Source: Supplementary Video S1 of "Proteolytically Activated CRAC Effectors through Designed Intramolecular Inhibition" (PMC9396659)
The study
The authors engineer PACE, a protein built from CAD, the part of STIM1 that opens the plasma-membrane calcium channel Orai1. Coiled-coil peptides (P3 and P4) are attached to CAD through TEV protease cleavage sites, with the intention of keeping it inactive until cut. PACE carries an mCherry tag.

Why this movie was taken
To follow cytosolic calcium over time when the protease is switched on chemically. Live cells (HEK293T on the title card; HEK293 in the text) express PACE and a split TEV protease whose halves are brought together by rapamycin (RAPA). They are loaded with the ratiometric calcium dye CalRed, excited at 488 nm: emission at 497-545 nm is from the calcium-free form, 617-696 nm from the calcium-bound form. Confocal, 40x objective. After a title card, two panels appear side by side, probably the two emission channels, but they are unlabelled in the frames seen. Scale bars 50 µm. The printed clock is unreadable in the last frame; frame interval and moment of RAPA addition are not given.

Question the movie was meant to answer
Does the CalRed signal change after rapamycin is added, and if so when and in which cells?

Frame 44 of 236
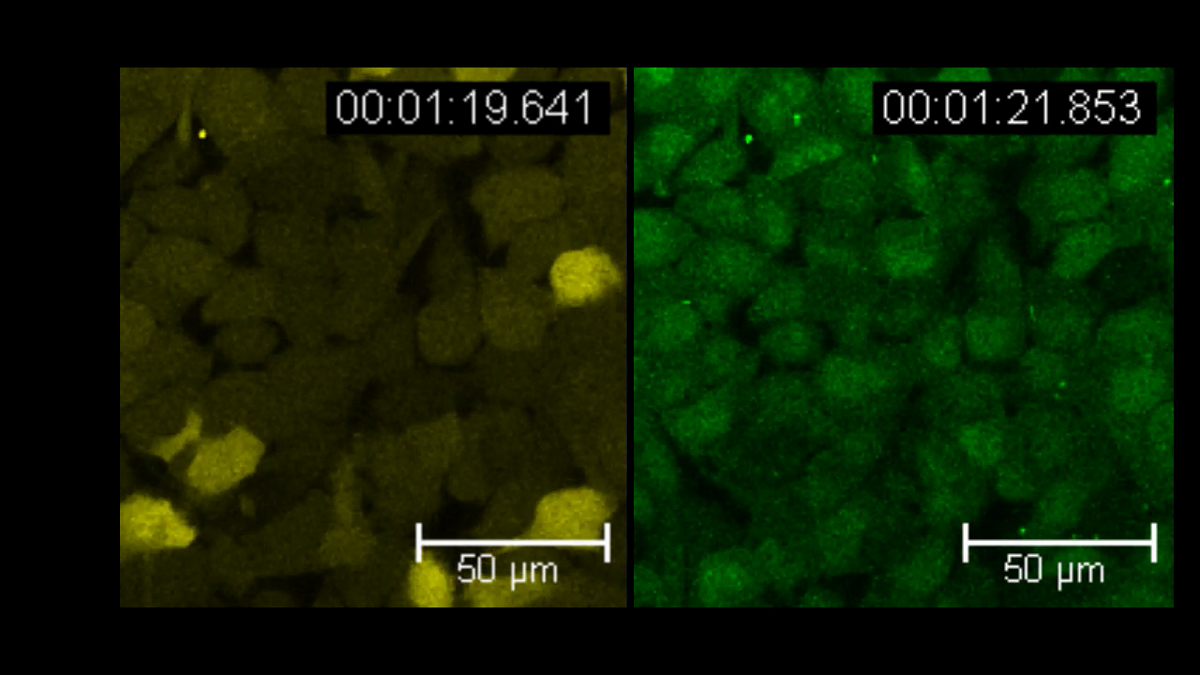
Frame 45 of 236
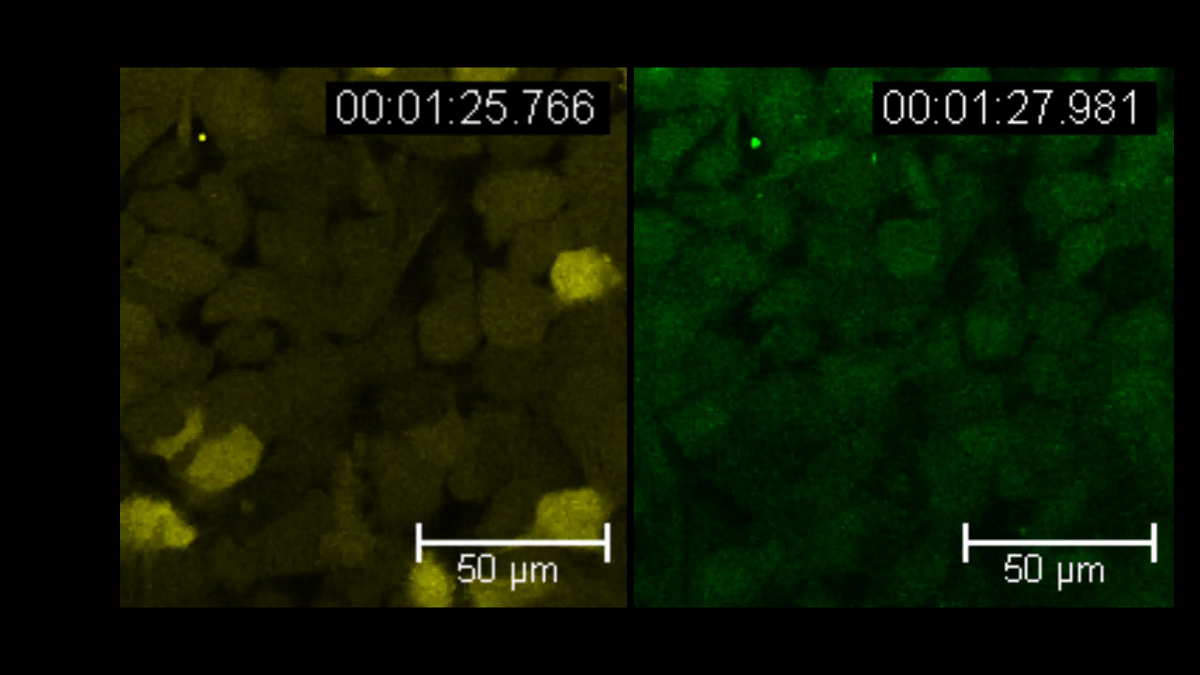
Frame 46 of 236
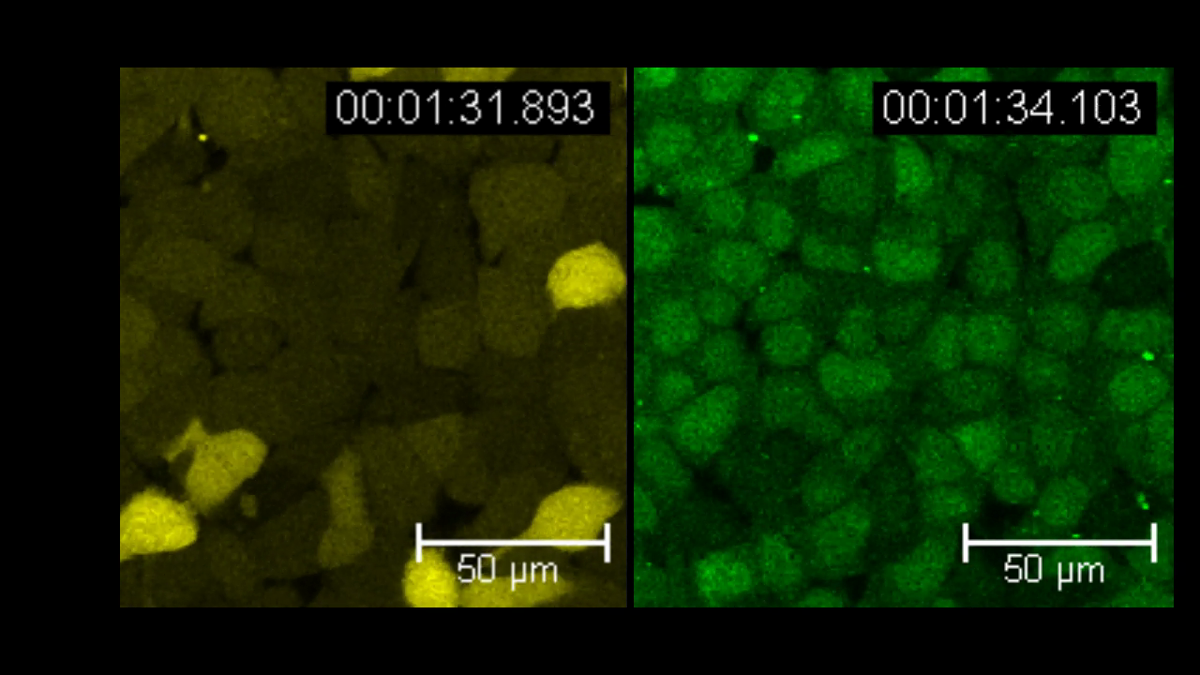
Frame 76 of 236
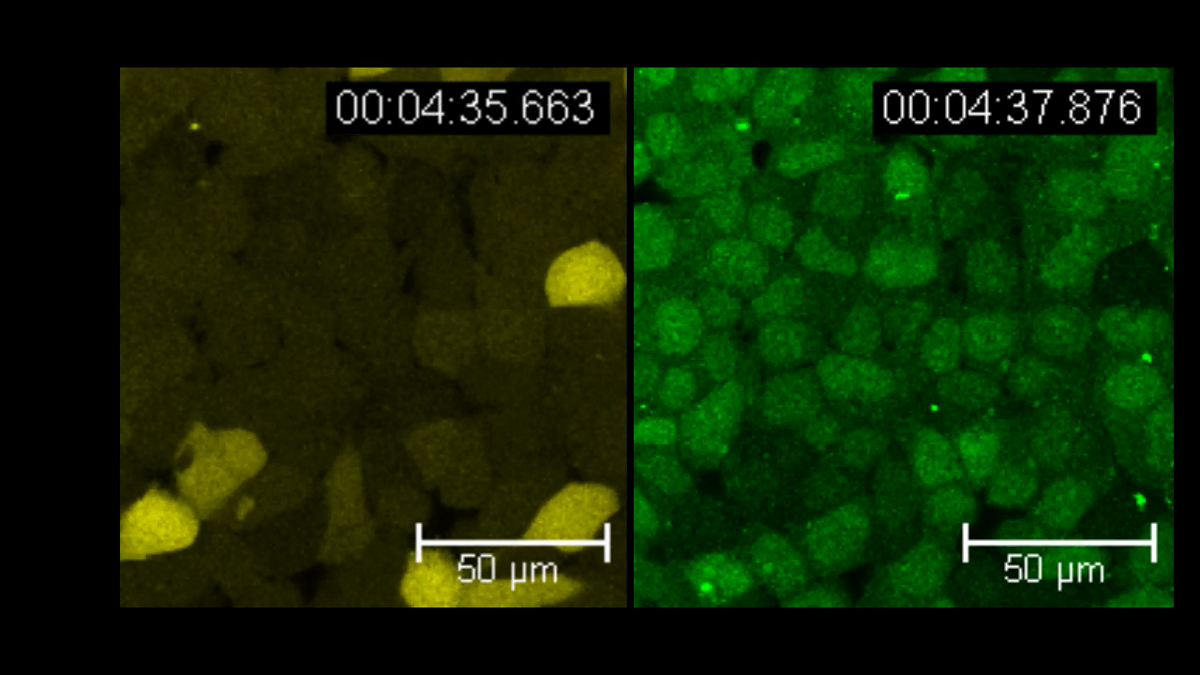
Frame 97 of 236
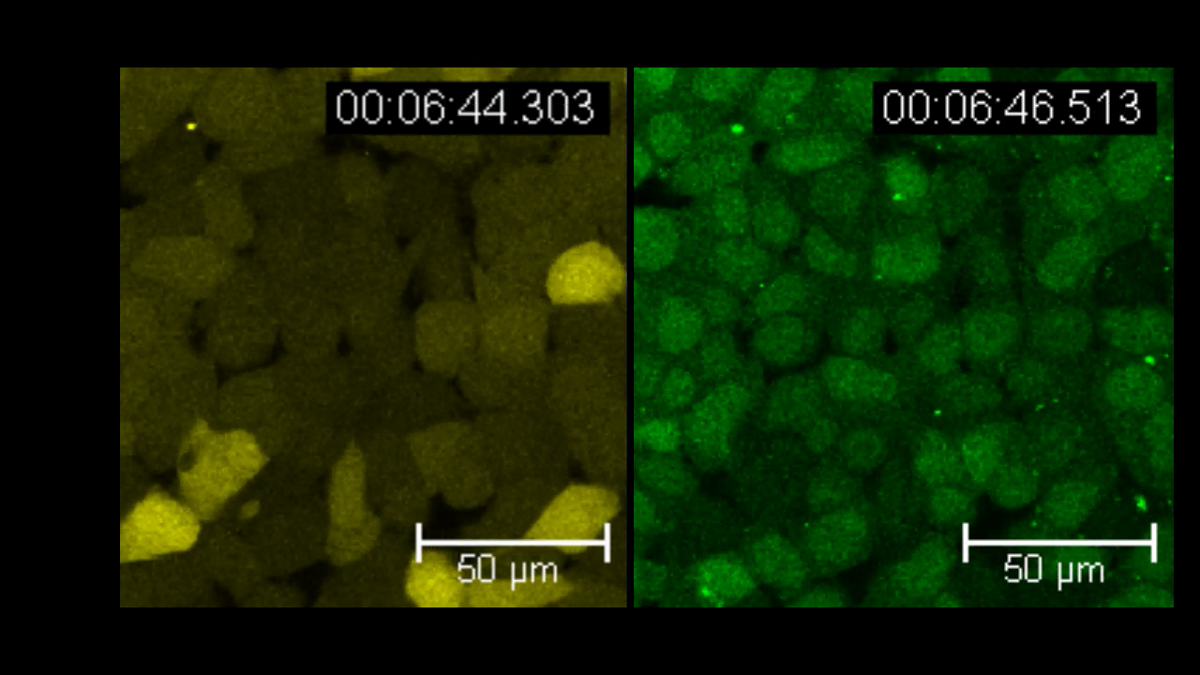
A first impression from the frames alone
Both shared disturbances are followed by the same calcium sequence: a dip lasting about 1.5 minutes, then a slow rise. Both bands drop together near 1:25 (frame 45) and 9:11 (frame 121), then recover. After the first, the band ratio falls by about a sixth to a low near 3:10, and rises from about 5:12. After the second, it falls from about 1.85 to 1.5 near 10:43, then climbs to about 2.3 by 14:48. The delays from disturbance to minimum are alike, about 1:40 and 1:30. The earlier notes treated the sag as intrinsic feedback, such as calmodulin acting on CAD, but the pairing suggests each disturbance may reset calcium. This is inference. Added solution could transiently lower external calcium or temperature, or mechanically stimulate the cells, and the second disturbance could be a second addition. Focus recovery may also bias the ratio, and two events could match by chance.

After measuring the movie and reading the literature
Calcium dips twice, but refocusing probably isn't why
In one film of cells whose calcium channel was being switched on by a drug, the calcium signal of the dim cell layer dipped and rose twice, each time close to a disturbance of the picture, but a third disturbance was not followed by the same quick dip, so the idea that each disturbance resets calcium is not supported.

What cannot be tested comes first. The claim needs an addition log, vehicle additions at both times and a movie with fixed focus; none is available. The one test available, whether each disturbance is followed by the same sequence, gave 2 of 3 events in this movie.

What is seen. In one field of CalRed-loaded HEK293T cells the yellow/green ratio of the dim layer falls by about a quarter after the disturbances at 86 s (111 of 111 tiles lower at +80-110 s) and 551 s (106 of 111), and then rises. The delay to the low is alike, near 90 s, but the first low lasts longer (26). The observation is confirmed.

Is it focus? The disturbances are changes of optical plane (13, 18), and much of the second fall comes in steps at refocusing (14). Frames matched for plane still fall, 0.95 to 0.86 and 1.40 to 1.20 (18), and red and green move in opposite directions once settled (14). A true ratio change remains. That it is calcium is inferred: the paper's band labels conflict with the movie (5, 9, 11).

Does disturbance cause it? After the third disturbance, at 853-863 s, only 29 of 111 tiles are lower at the same delay and the median is higher by 8% (34). A third fall does follow in 104 of 111 tiles, but it begins near 913 s and bottoms about 285 s after that event (18, 34). It may be a slow wave or a late response. The second decline may have started before the refocus (533 s, CI 515-545), though focus was already drifting (34). Against my reading, slopes change close to event 2 (26), Video S2 has one early disturbance, one dip and no waves (30), and a third of tiles reach their third low only at the movie's end, so no regular period is shown (34). For it, a single ionophore addition gives waves in Fig. S5A, and the control in S5B has spikes without lasting sag (15, 31). That control also drifts up and drops at a spike near 590 s, which supports an optical share.

What is known. Fig. 3C already plots both dips and the spikes; the passages read report only the influx at 300 s (3, 5, 22). Slow calmodulin inactivation of Orai1 is known (28) but untested here. What remains new is a caution: declines in this plotted trace lie beside refocusing events.

Verdict. Real dips, already plotted. The first repeats with a second inducer (1 of 1 movie). The reset idea is not supported, at about 20%; addition followed by slow waves with coincident refocusing, about 50%. Mechanism is untested.

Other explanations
1. Each disturbance resets calcium (mechanical, temperature, dilution, second addition): about 20%. For: 106 and 111 of 111 tiles fall after events 2 and 1 with equal depth (30, 34); Video S2 has one event and one dip (30); fall 3 could be a late response to event 3 (34). Against: event 3, 29 of 111 tiles (34); fall 2 may begin before the refocus (34); the control in Fig. S5B has spikes near 20, 190, 590 and 880 s without a lasting sag below baseline (31), though what was added is not stated and those cells may lack active PACE.
2. Mainly optical: about 15% for dip 2, under 5% for dip 1. For: 9-11% steps at refocusing (14); in control Fig. S5B the mean climbs to about 1.18 before 590 s and is back near 1.0 after the spike (31), much like focus drift and correction. Against: matched planes still differ (18); red and green move oppositely in settled planes (14).
3. Slow calcium-dependent inactivation of Orai (calmodulin), as sole cause of fall 2: about 8%; it may also feed the waves. It does not easily explain dip 1, which precedes the rise. Untested.
Remainder, about 7%: none of these.

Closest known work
Nearest: PMC9396659 (opened; source), Fig. 3C plots both dips and both rises. What it does not state is that the declines lie beside focus disturbances, and that a third one breaks the pattern; that is all that is left as new, and it is mainly a caution on reading the trace.
PMC5648805 (opened by passages, 28): calcium-calmodulin promotes slow inactivation of Orai1 through SOAR over tens of seconds to minutes, by patch-clamp; same machinery, no layer-wide repeated falls and no dip before the rise.
Not opened (search openings only): PMC7229178 (25), ORAI2/3 in receptor-evoked oscillations; PMC6927941 (29), slow spontaneous oscillations, events up to about 300 s, in striatal neurons. Searches found no paper on refocus-paired CalRed dips (19, 24).

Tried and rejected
- Panel shift of 61 px from phase correlation: spurious (14); 547 px used (11, 18).
- First S2 analysis was normalised to the title card and discarded (12); redone (16, 30).
- Pure focus artefact for both dips: not enough by matched planes (18), though steps remain.
- Background offset: excluded over 0-10 grey levels (27).
- My first statement that the third fall had no trigger is withdrawn: its onset is 50-60 s after disturbance 3 (34). Regular period also withdrawn.
- Bright mCherry cells were not used as focus reference; their signal falls through the movie (11, 27).
- Figure traces were read by eye, not digitised.

